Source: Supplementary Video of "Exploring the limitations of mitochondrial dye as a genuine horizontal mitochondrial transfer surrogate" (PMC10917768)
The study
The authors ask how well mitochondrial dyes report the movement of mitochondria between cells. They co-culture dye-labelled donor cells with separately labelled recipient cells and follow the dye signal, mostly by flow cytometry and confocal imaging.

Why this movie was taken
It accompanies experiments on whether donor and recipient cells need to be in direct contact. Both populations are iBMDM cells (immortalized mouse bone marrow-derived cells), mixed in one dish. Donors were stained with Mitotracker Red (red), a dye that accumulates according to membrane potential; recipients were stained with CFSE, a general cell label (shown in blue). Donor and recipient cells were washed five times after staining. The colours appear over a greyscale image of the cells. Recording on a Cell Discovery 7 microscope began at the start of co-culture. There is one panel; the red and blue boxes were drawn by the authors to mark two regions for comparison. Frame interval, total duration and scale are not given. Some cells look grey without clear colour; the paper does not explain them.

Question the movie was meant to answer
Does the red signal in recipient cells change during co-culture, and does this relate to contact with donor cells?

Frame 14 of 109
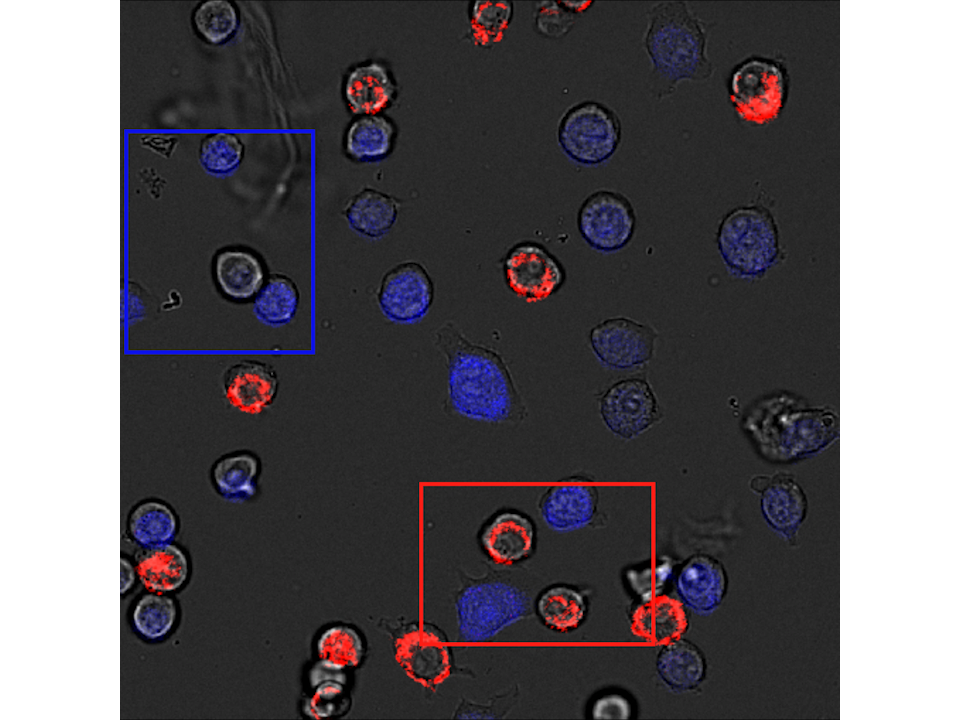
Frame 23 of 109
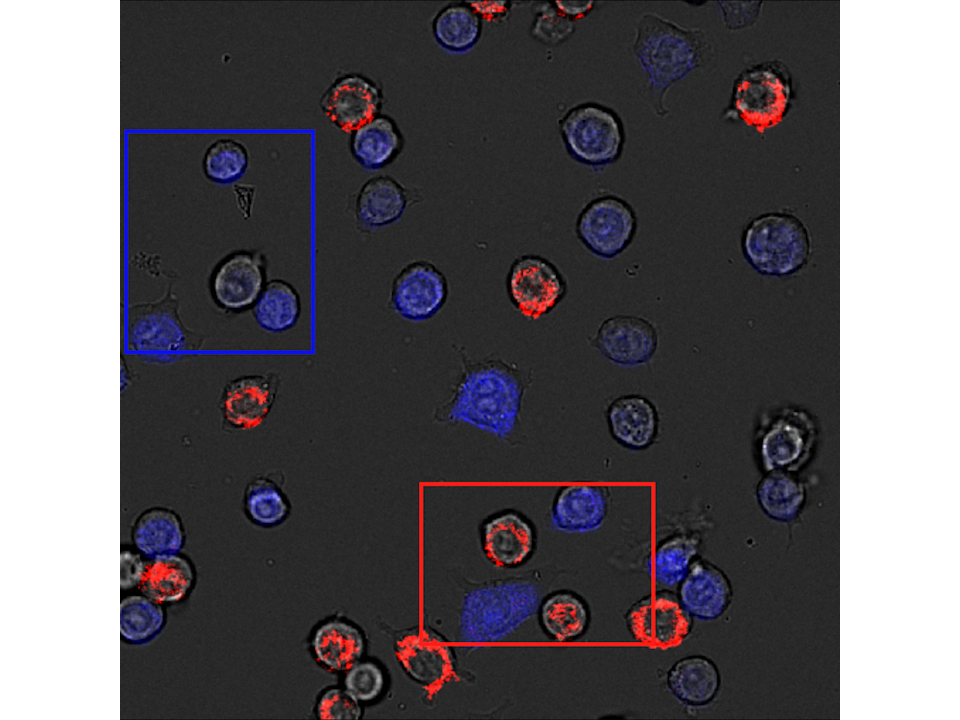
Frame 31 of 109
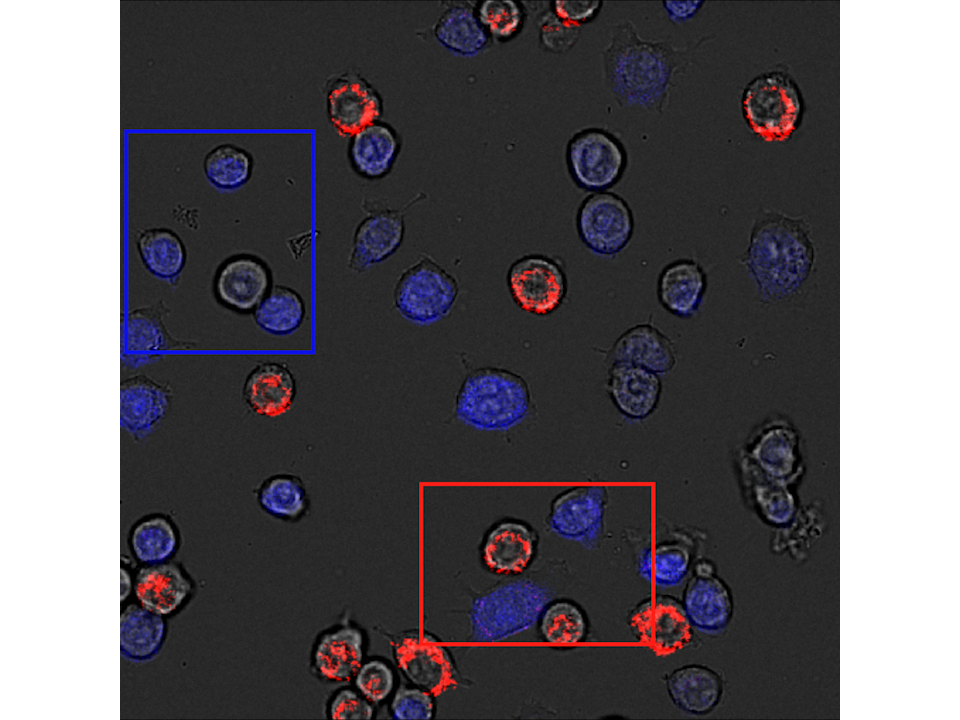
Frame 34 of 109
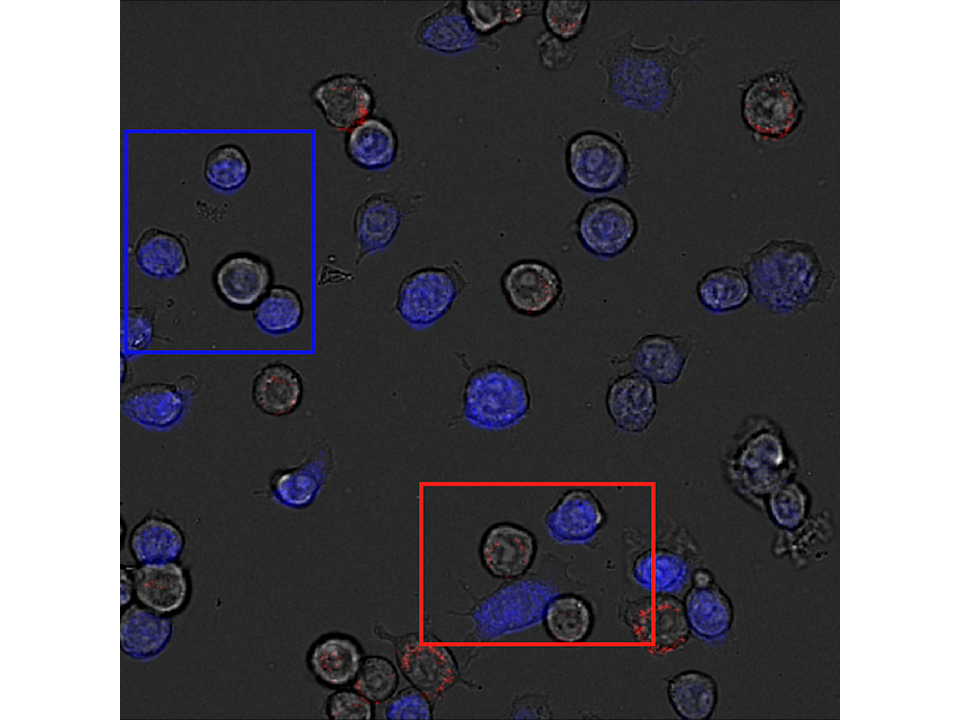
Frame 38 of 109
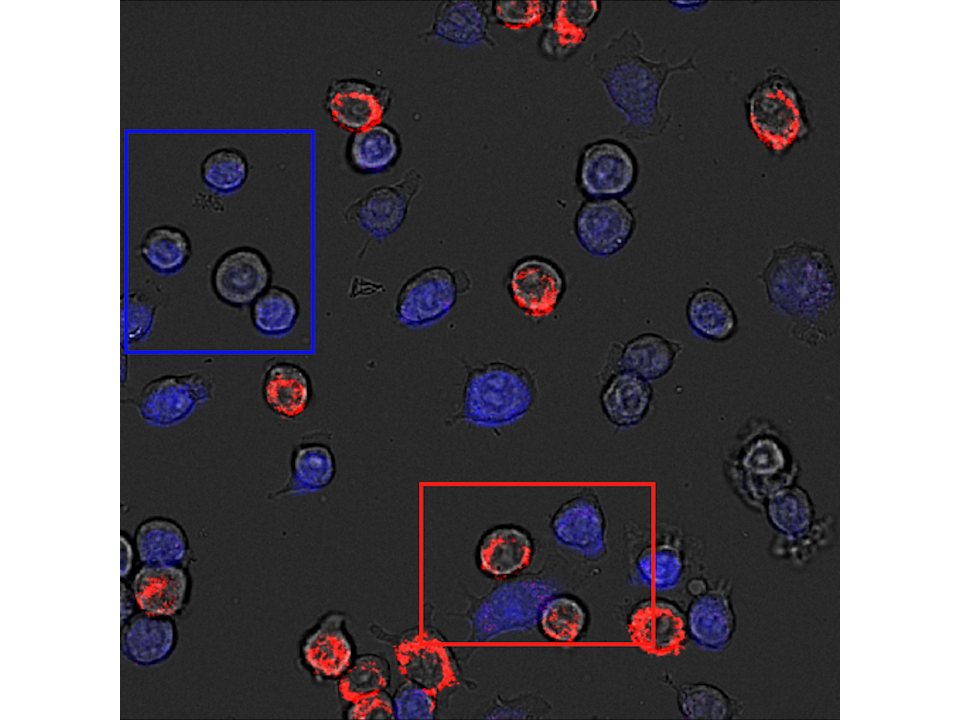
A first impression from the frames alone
Recipient label starts near donors and later rises in distant cells, like a spreading soluble source. Frames, using the estimates in the notes: speckled area near donors settles at about 6-8% of CFSE area, while distant recipients climb from about 0.1% to 1-2% and then 3%. Two donor-poor-box recipients become speckled without visible donor contact. Established: cationic mitochondrial dyes can leave one cell and be captured by polarized mitochondria in another. Inference: a local source that fills the medium gives both early proximity dependence and late loss of contact dependence, so the apparent need for contact would depend on when one looks. Free diffusion in medium is fast, so a lasting gradient needs slow release with strong local capture, or particles that travel slowly.

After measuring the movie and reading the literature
Some cells far from donors also gain dye
In one movie, 4 of 11 tracked recipient cells that were never seen near a dye-loaded donor clearly gained specks of mitochondrial dye, including one inside the authors' "no transfer" box, while cells beside donors usually gained more and showed it earlier.

The movie asks whether Mitotracker Red reaches CFSE-labelled macrophages only where they touch stained donors. I tracked recipients and measured red specks in each. The test that would settle the route, a recipient-only movie or donor-conditioned medium on these cells, cannot be run here, and the paper's transwell result points the other way.

The observation holds. Eight recipients beside donors average 2.8% speckled area by frames 21-31 and about 7% from frame 48. Eleven never within 20 px of a visible donor go from 0.5% to 2.6%. The distant rise is uneven: 4 of 11 become clearly positive, 5 weakly, 2 stay essentially dark. In the blue box, which the legend says cannot obtain dye, 2 of 5 tracked cells become clearly speckled. One of these came close to a donor; the other stayed 79 px or more away, nearly two cell diameters, and is the clean exception. Cell-free background is blank.

In frames 32-37 the red channel loses three quarters of its donor signal, then recovers. Specks seeming to appear at frame 38 are partly this reset, so those frames were excluded. Distant cells rise before it (11 of 11) and after it (9 of 11).

The interpretation is only partly right. A weak supply through the medium is the simplest account, but a spreading front is not shown. Among never-near cells neither uptake nor onset clearly depends on distance, with little power at n=11. Much of the early delay is a detection threshold. Loss of proximity dependence is unproven: distance predicts signal at frames 81-98 (rho -0.62) and is not significant in the final 11 frames (rho -0.39, n=18); near and far cells do not differ in late change.

Evidence against a uniform pool is the fifty-fold spread among distant cells, besides nearly negative transwells and fifth-wash buffer. Vesicles taken up by some cells, unseen nanotubes and autofluorescence remain possible. What carries the dye is untested.

The paper states contact is necessary and does not report the distant rise. Contact-free transfer is already published: a 2026 study shows MitoTracker reaching neurons through conditioned medium. What is left as new is modest: a movie offered as evidence for contact dependence contains at least one clear exception in its own negative region.

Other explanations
These can overlap; likelihoods are not exclusive.
1. The distant "delay" is mostly a visibility threshold on a clipped display (60% for the early delay; compatible with the main account). For: near cells read at threshold 20-40 have reached 0.28-0.18 of final by frames 21-31, far cells at threshold 10 0.21. Against: at frames 38-47 far cells are at 0.56, near cells at 0.81-0.95.
2. Short-range gradient in medium, no separate contact route (15%). For: overall distance correlation. Against: none among never-near cells; summed 1/r to visible donors predicts worse (0.20-0.37 v -0.43 to -0.50). Established: small dyes cross such a field in seconds to minutes.
3. Vesicles, debris or mitochondria reaching some cells (20%). For: punctate label; large cell-to-cell spread; in a 2026 paper the vesicle/mitochondria fraction adds to transfer. Against: almost no free red specks in background, though dim or small carriers would be missed.
4. Missed contact: nanotubes, relay through other recipients, hidden donors (12%). For: brightfield cannot exclude them; tracks 6 and 11 come within 5 and 42 px of the field edge. Against: the four clear cells keep their distance under a laxer donor threshold; tracks 0 and 4 look isolated.
5. Focus, gain or autofluorescence (10%). For: red reset at frames 32-38; no recipient-only movie. Against: rise on both sides of it, dark distant cells, blank background; area and CFSE do not predict far uptake (0.22, 0.32, not significant).

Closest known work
PMC13030966 (opened; Cell Reports Methods 2026) is the nearest: MitoTracker passes from washed astrocytes to neurons in co-culture and through conditioned medium, rising over about 60 min, without GFP-labelled mitochondria; supernatant and pellet both carry it. Same: contact-independent dye transfer after repeated washing, same dye product (M7512). Differs: cell types; no comparison by donor distance in the passages read. It cites the source paper.
PMC10917768 (opened): the source; same movie, opposite conclusion on contact.
PMC12213397 (not opened, abstract): P-glycoprotein extrudes mitochondrial dyes, a possible release route.
PMC5699187 (not opened, abstract): related caveat for lipophilic dyes in vesicle studies.
LEFT AS NEW: only the per-cell, per-distance reading of this movie, including an exception inside its own negative box.

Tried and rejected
Free red particles in medium: none to speak of beyond the donor rim, every fifth frame sampled. CFSE bleed-through: brightness does not predict red; bright track 8 stays near 1%. Flatness: distance correlation survives area. Donor halo: background 8-20 px from donors at most 0.05%. Gradient among never-near cells and summed 1/r model: no support. Different late/mid change near v far: not significant, p=0.40 and 0.60 by threshold; near cells range from -1.4 to +1.4 in log ratio. Dim donors missed by my threshold: distances barely change, except track 15 (62 to 46 px). Whole-frame registration failed and was not used. Of 8 far cells passing a sustained 1.5% threshold by whole-segment measure, only 4 exceed 2% by the disc measure, so the claim is narrowed.

